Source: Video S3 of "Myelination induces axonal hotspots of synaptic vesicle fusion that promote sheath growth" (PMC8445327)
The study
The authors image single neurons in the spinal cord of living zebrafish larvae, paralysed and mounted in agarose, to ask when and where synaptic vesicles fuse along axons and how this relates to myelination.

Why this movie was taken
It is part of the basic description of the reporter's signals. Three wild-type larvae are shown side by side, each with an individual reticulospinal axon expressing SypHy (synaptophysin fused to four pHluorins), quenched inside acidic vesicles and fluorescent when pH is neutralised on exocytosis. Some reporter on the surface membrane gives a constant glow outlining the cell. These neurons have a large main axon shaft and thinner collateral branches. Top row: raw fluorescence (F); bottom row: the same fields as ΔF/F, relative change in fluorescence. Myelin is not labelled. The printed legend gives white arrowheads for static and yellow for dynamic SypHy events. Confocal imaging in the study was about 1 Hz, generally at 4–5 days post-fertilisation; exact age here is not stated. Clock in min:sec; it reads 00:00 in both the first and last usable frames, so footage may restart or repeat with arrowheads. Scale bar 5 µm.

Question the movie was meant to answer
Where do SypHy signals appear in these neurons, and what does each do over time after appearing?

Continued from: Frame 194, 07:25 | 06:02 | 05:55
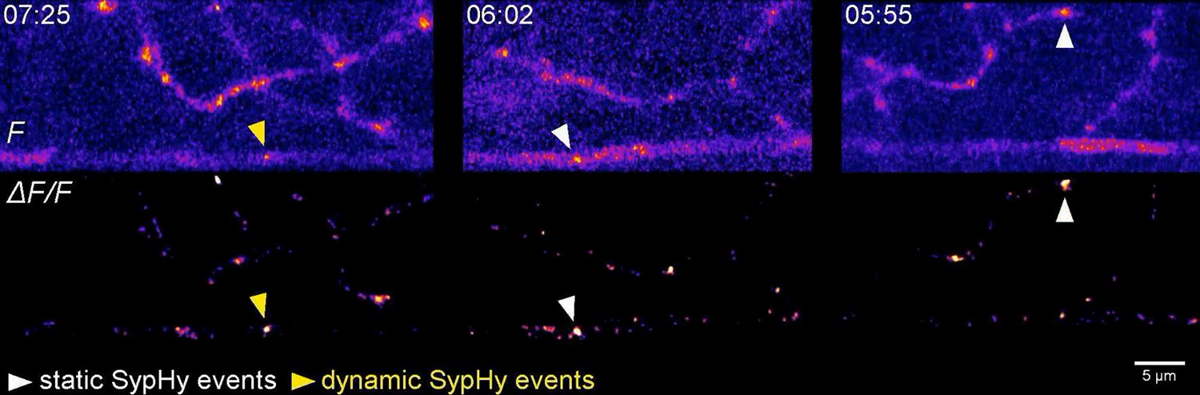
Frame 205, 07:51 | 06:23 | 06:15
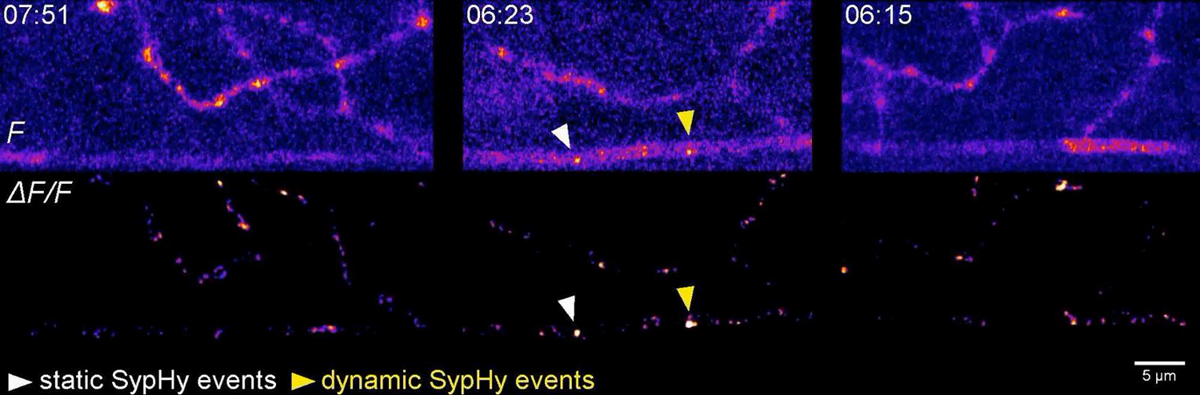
The left neuron now moves its exposed SypHy back the way it came. After a near-pause to 07:30, the labelled signal advances about 6 µm by 07:42 at roughly 0.5 µm/s, in the opposite direction to its earlier runs. Steady progress through successive positions favours motor-driven membrane over separate fusions, and the reversal suggests engagement of opposing motors or a change of track. Its label ends at 07:43, but a ΔF/F signal remains at the stopping point to 07:51, so the membrane is dimmer rather than fully cleared. The collateral bead near its branch end holds until about 07:37, then fades in place.

The middle shaft probably fuses vesicles at a second point, about 11 µm beyond its static site: a compact spot, absent at 06:19, is strong at 06:23. It is labelled dynamic, but no movement is visible yet. The static site stays in place, while its former partner runs about 3 µm farther off at 06:06–06:14 and is lost, so part of that exposure leaves.

The right neuron's upper collateral end loses its label after 06:08, yet ΔF/F remains raised there and a second patch lights about 2 µm beyond, so release or redistribution continues.

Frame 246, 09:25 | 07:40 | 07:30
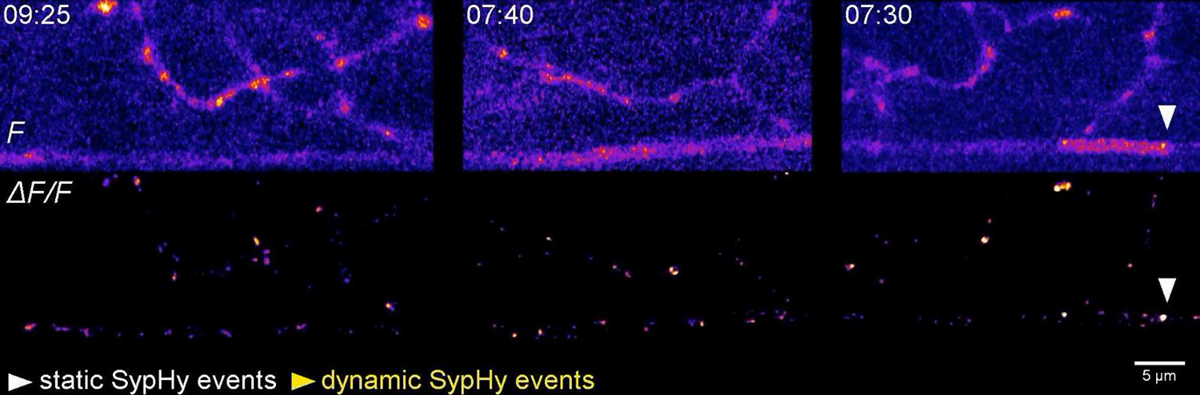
The middle neuron's shaft shows both fates side by side. The second exposure stays near its onset site until 06:46, advances about 3 µm by 06:54, lingers until 07:03, returns by about 07:11 and then fades from 07:27. Its static neighbour barely shifts, so sample drift does not explain this. The static site stays bright to 07:27, nearly two minutes after onset, then is lost by 07:40. Re-quenching or dispersal could end both; the nearby shaft glow persists. One collateral point brightens repeatedly, suggesting recurrent release.

The left shaft's signal, no longer labelled, turns again: it retraces about 5 µm by 08:11, steps forward nearly 2 µm, holds until 08:25 and is lost after 08:30. Repeated reversals suit bidirectional motor transport of membrane that stays unquenched for two minutes. A thin collateral also keeps a compact signal that creeps 1–2 µm before fading after 09:02.

The right neuron probably fuses vesicles on its shaft, at the far edge of the reporter-rich stretch: a spot stands out at 07:03, gains a static label at 07:05 and holds position to 07:30. Beyond its upper collateral end, the second patch lasts to about 07:05, while the end itself rises and falls.

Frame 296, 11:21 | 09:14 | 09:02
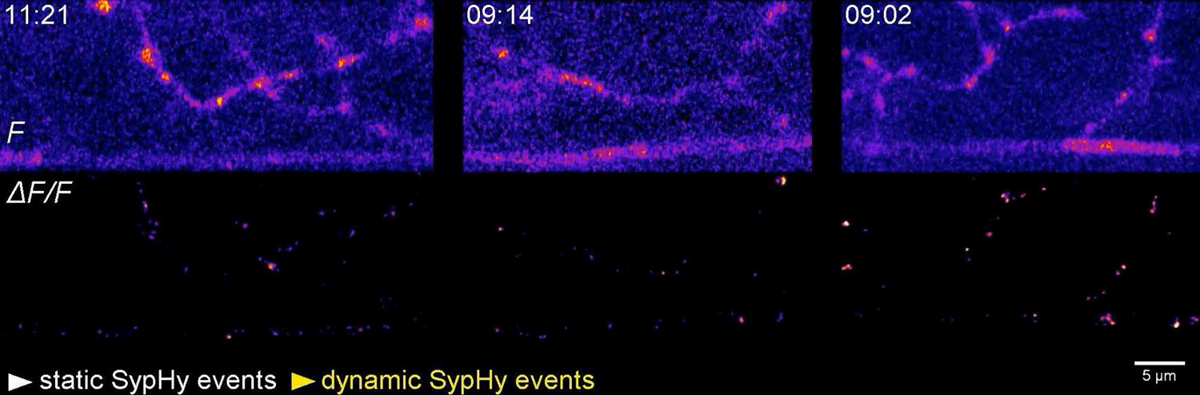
The labelled exposures are clearing, and no new label appears in any neuron after the right shaft's. That signal fell sharply from 07:32 and was gone by about 07:38, so it lasted some 30–35 s. It fades without a bright packet leaving, while the surrounding reporter-rich stretch keeps its glow; local re-acidification or dispersal into shaft membrane fits better than general dimming. Weak ΔF/F spots recur from 08:16 about 1 µm beyond it, perhaps further release near the stretch's edge.

The left neuron is not quiet. On its thin collateral, just above a branch crossing, SypHy signal present from 09:25 peaks at about 09:57–10:10 and shifts toward the crossing by 10:18, while the crossing itself brightens from 10:02; both are weak by 10:44. Nearly a minute of signal suggests a sustained or replenished exposure, partly mobile. Its shaft also holds a modest spot at 10:07–10:30.

The right upper collateral end stays raised until about 08:31, then dims by 08:48–09:02, suggesting its repeated release has paused. The middle neuron's collateral point holds position until 08:27, then fades, consistent with a bouton that retained or replenished SypHy for at least 45 s. Brightening on the right shaft and its descending collateral at 09:02 is too recent to judge.

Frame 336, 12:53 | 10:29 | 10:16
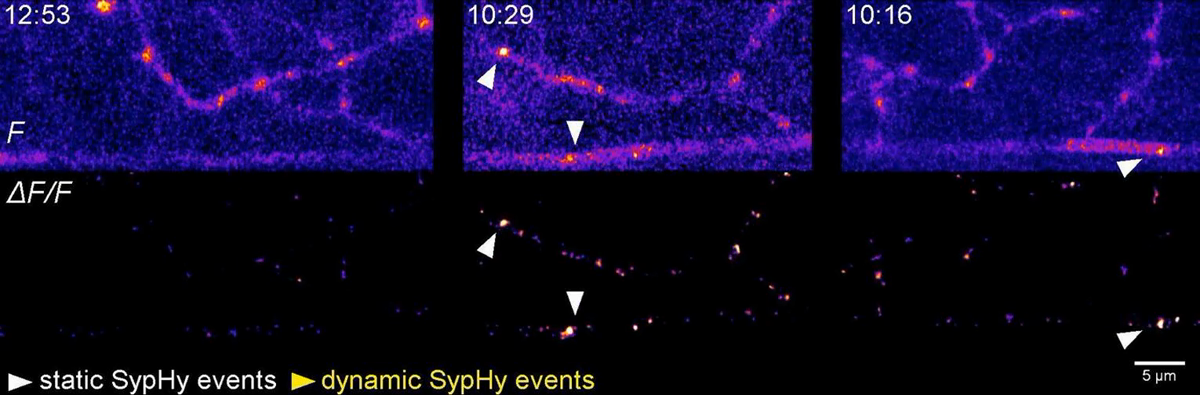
The middle neuron now probably fuses vesicles on both compartments. Near its collateral end, a bead that was only modest at 09:52 is strong in F and ΔF/F by 10:05 and stays put to 10:29, consistent with fusion at a bouton that confines or replenishes SypHy. On its shaft, an unmarked site brightens by 09:27, holds position, and weakens after about 10:05. A second site about 6–7 µm away is labelled static at 10:29, but its persistence cannot yet be judged. ΔF/F also rises at several other collateral points by 10:16, perhaps reflecting a burst of activity, though better focus could contribute.

The right shaft retains a new static signal at the far edge of its reporter-rich stretch from 09:15 to 10:16, despite flicker. It lies close to the earlier labelled site, suggesting repeated use of that region. Neighbouring ΔF/F spots may be separate fusions or spreading reporter.

The left neuron shows no clear event.

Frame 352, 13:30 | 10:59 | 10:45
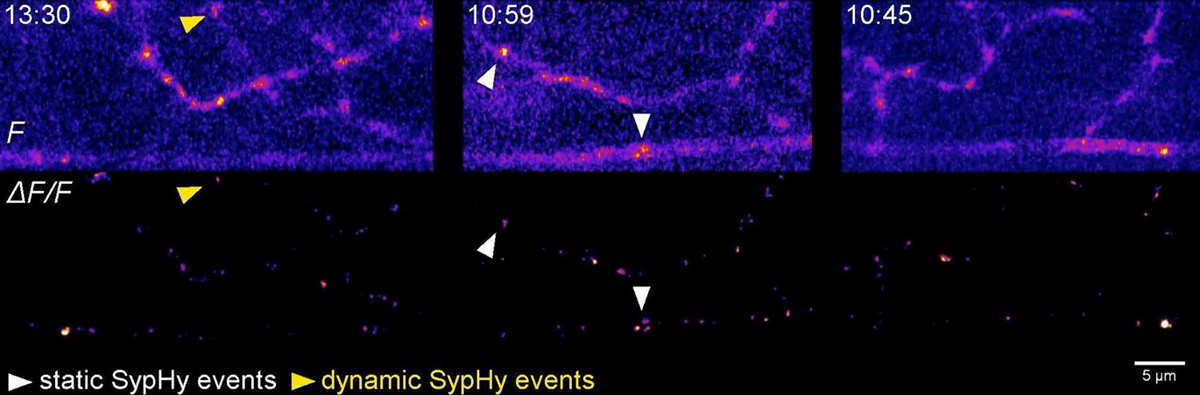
The middle neuron's shaft probably makes two successive exposures about 7 µm apart. The site labelled at 10:29 is weak by 10:35 and lost by 10:39, so that exposure was brief. Meanwhile the second site, already modestly raised, strengthens by 10:35 and gains the static label. This is a handover between sites, since no packet is seen crossing between them. The second signal holds position to 10:59 while its ΔF/F declines. At its collateral end, ΔF/F weakens after 10:44 in place, suggesting slow local quenching or dispersal.

The right shaft probably reuses its far-edge site: SypHy signal dips around 10:25, after the static label ends, then rises within about 1 µm by 10:31 and stays strong to 10:45. Fusion at a repeatedly used site fits well.

The left shaft also gains an unmarked spot, growing from 13:05 to 13:30 almost without moving. One of its thin collaterals carries a newly labelled dynamic signal from 13:23, but it is faint and has not visibly travelled.

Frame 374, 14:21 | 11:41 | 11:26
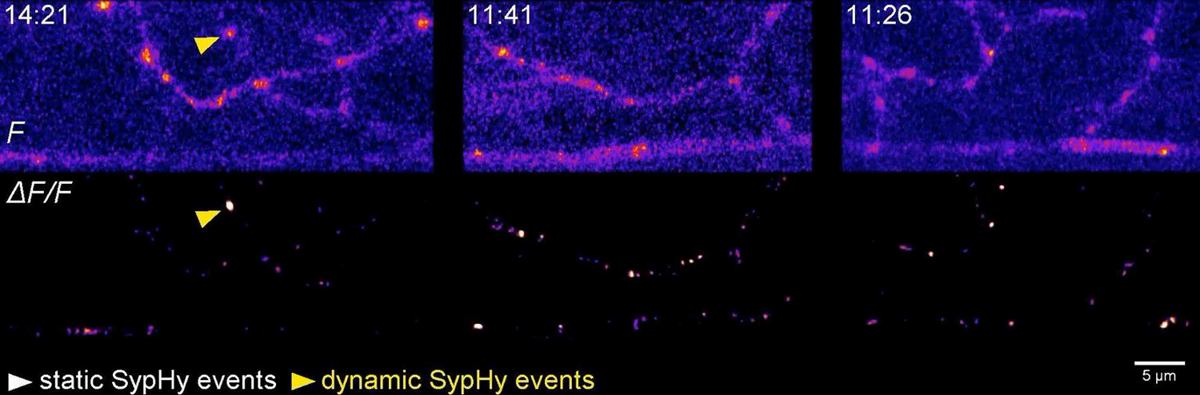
The left neuron probably moves exposed SypHy along its thin collateral, then holds it in place. The labelled signal advances about 1 µm by 13:40 and nearly 2 µm more by 13:46, toward the brighter neighbouring branch, then shifts little to 14:21. It is faint while moving and strengthens in ΔF/F after stopping, becoming compact in F too. A carrier of not yet re-acidified membrane that pauses would explain the displacement, but transport alone does not explain the brightening: fusion at the stopping site, accumulating membrane or better focus could. Its shaft spot flickers at 13:39 but recovers and stays within about 1 µm until about 14:02, so that exposure lasted nearly a minute before weakening.

The middle collateral end keeps clearing in place: F falls steadily to near its earlier level by about 11:25, while ΔF/F only fluctuates. Its labelled shaft site brightens once more near 11:05, then weakens. A different shaft spot and several collateral points at 11:41 are too recent to judge.

The right shaft's far-edge site holds signal to 11:26, supporting confinement or replenishment. A weak ΔF/F cluster also persists on that shaft below the descending collateral from 10:47, without a clear rise in F.

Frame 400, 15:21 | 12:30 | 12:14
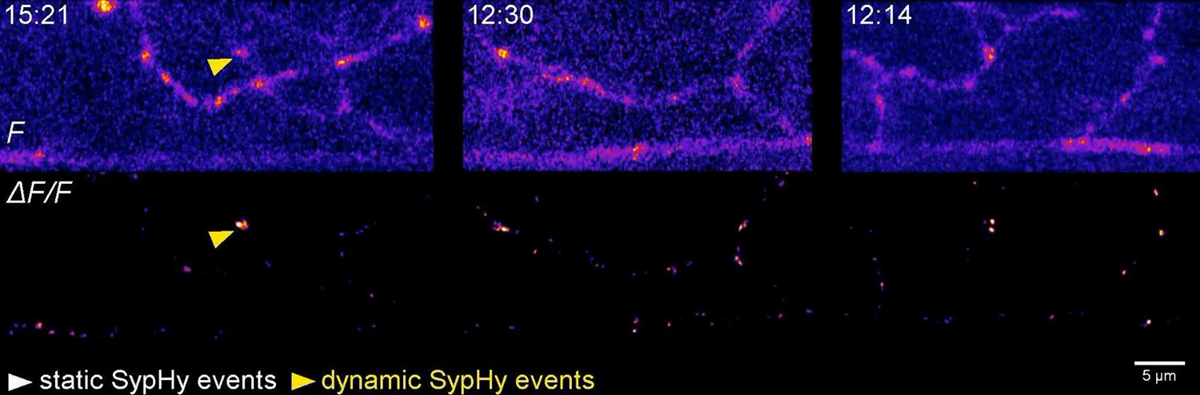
The left neuron still holds exposed SypHy on its thin collateral, about two minutes after it was labelled, but the membrane is not fully stopped as I suggested. From 14:21 it creeps about 2 µm toward the brighter branch by 15:21, with a partial backward step at 14:42, while nearby beads barely move. Its signal stretches at 14:42, breaks up at 15:00, then partly recovers. Loosely tethered or intermittently transported membrane fits better than smooth one-way transport.

The middle neuron moves exposed SypHy along its shaft. The spot parked since about 11:37 sets off at 11:54 and passes through successive positions over nearly 10 µm by 12:11, about 0.6 µm/s, dimming as it goes. Such even, one-way progress favours motor-driven membrane over separate fusions; it carries no label.

The right shaft's far-edge site loses its SypHy abruptly, strong until 11:48 and gone at 11:50. A compact spot then stands about 1 µm nearer the collateral junction from 11:52, shifts another 0.5 µm and persists to 12:14, so the exposed patch may have been displaced rather than cleared, or a neighbouring site took over. On the right upper collateral, a bead on its ascending part stays raised from 11:33, whereas the end brightens only briefly at 11:57.

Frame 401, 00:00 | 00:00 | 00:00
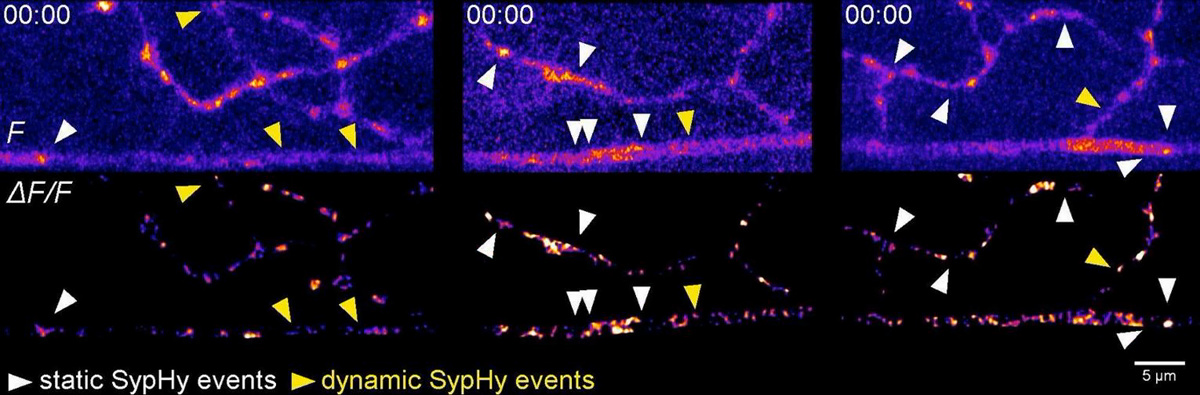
The neurons show no new physiology here: all three clocks return to 00:00, so this is the opening state with the labelled sites gathered into a map, not a sudden re-exposure of SypHy. The labels fall on collaterals and main shafts alike. On shafts, all three neurons carry static sites, while the left has two dynamic ones and the middle one; dynamic labels sit on collaterals in the left and right neurons. Probable fusion is therefore not restricted to conventional collateral boutons, and exposed membrane can stay confined or travel in either compartment. Two right-shaft sites lie only about 1 µm apart, consistent with repeated use of that region, though each label marks location, not simultaneous activity.

Compared with the end, the starting axons have brighter F and much more widespread ΔF/F. I earlier suggested this might be recently exposed SypHy, but two other recordings in the same study begin with a similar excess that declines over minutes, so bleaching of standing surface reporter probably explains much of it. Myelin is unlabelled, so any link to myelination remains untested here.

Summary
Reticulospinal neurons fuse synaptic vesicles with the surface membrane, exposing SypHy to neutral pH; the signal fades when retrieved membrane is re-acidified or the reporter spreads. Here, probable fusions occurred on collaterals and main shafts against a standing surface glow. The right neuron lit a collateral fork at 00:09, a bend at 04:52 and a branch end by 05:12, essentially in place. Near the shaft, its dynamic collateral signal appeared at 00:27, drifted about 1 µm away from the shaft and was nearly gone by 01:30. The left shaft held a static signal from 03:39 to about 05:30. It then carried one labelled signal outward (06:09–06:16), after an unmarked departure at 05:57, and a second the opposite way from 06:20, which reversed at 07:30 and again before its loss near 08:30. The middle shaft retained a static site from 05:40 to 07:37 while a second, from 06:23, moved about 3 µm and returned. Shaft sites in the middle and right neurons were active again late (about 09:15–12:14). Overall F and ΔF/F fell with time, probably largely through bleaching.

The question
SypHy signals appear on collaterals and main shafts, and either fate occurs in both compartments. Static signals brighten, stay near their origin and fade over tens of seconds to minutes: the right bend (from 04:52), left shaft (03:39 to about 05:30) and right shaft (07:03–07:36). Dynamic signals are displaced: clearly on the left shaft (05:57–06:18 and 06:20–08:30), modestly on the middle shaft (06:23–07:27) and left collateral (13:23–15:21). The two classes are not sharply separate: unmarked signals moved and then parked (middle shaft, 04:02–04:40) or sat still and then left (left shaft at 05:55; middle shaft at 11:54). The final labelled map shows both compartments. Shaft noise and the standing glow blur weak events, and the movie cannot tell re-acidification from dispersal or prove where a moving signal fused. Frequency and myelination are not addressed. In other work on these neurons, botulinum toxin blocks SypHy events, supporting fusion as their source [PMC11427734].

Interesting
1. The right shaft lit repeatedly within about 1 µm at the far edge of its reporter-rich stretch (07:03, 09:15, 10:31), and the last signal gave way at 11:50 to one about 1 µm nearer the collateral junction. This could be a stable release site, or trapped reporter that occasionally slips. Moderate confidence. Longer imaging with active-zone and myelin markers, with botulinum-silenced axons as control, would test it.

2. Shaft signals travelled both ways, at about 0.2–1.6 µm/s, with pauses and reversals, including unmarked runs of 5–15 µm on the left and middle shafts. This may reflect motor-driven endosomes not yet acidified. Moderate confidence for the clearest runs (left 07:30–07:42, middle 11:54–12:11), lower for the faint ones. Rab5 co-labelling and mild microtubule or dynein disruption would test it.

3. Exposure lasted about 25 s at one right collateral site (01:39–02:06), which lit again at 02:47, but nearly two minutes on the middle shaft. Recurrent fusion or different retrieval rates could explain this. High confidence that durations differ, low for the cause. Simultaneous calcium imaging would relate rises to activity; blocking the vesicle proton pump would show whether re-acidification ends them.

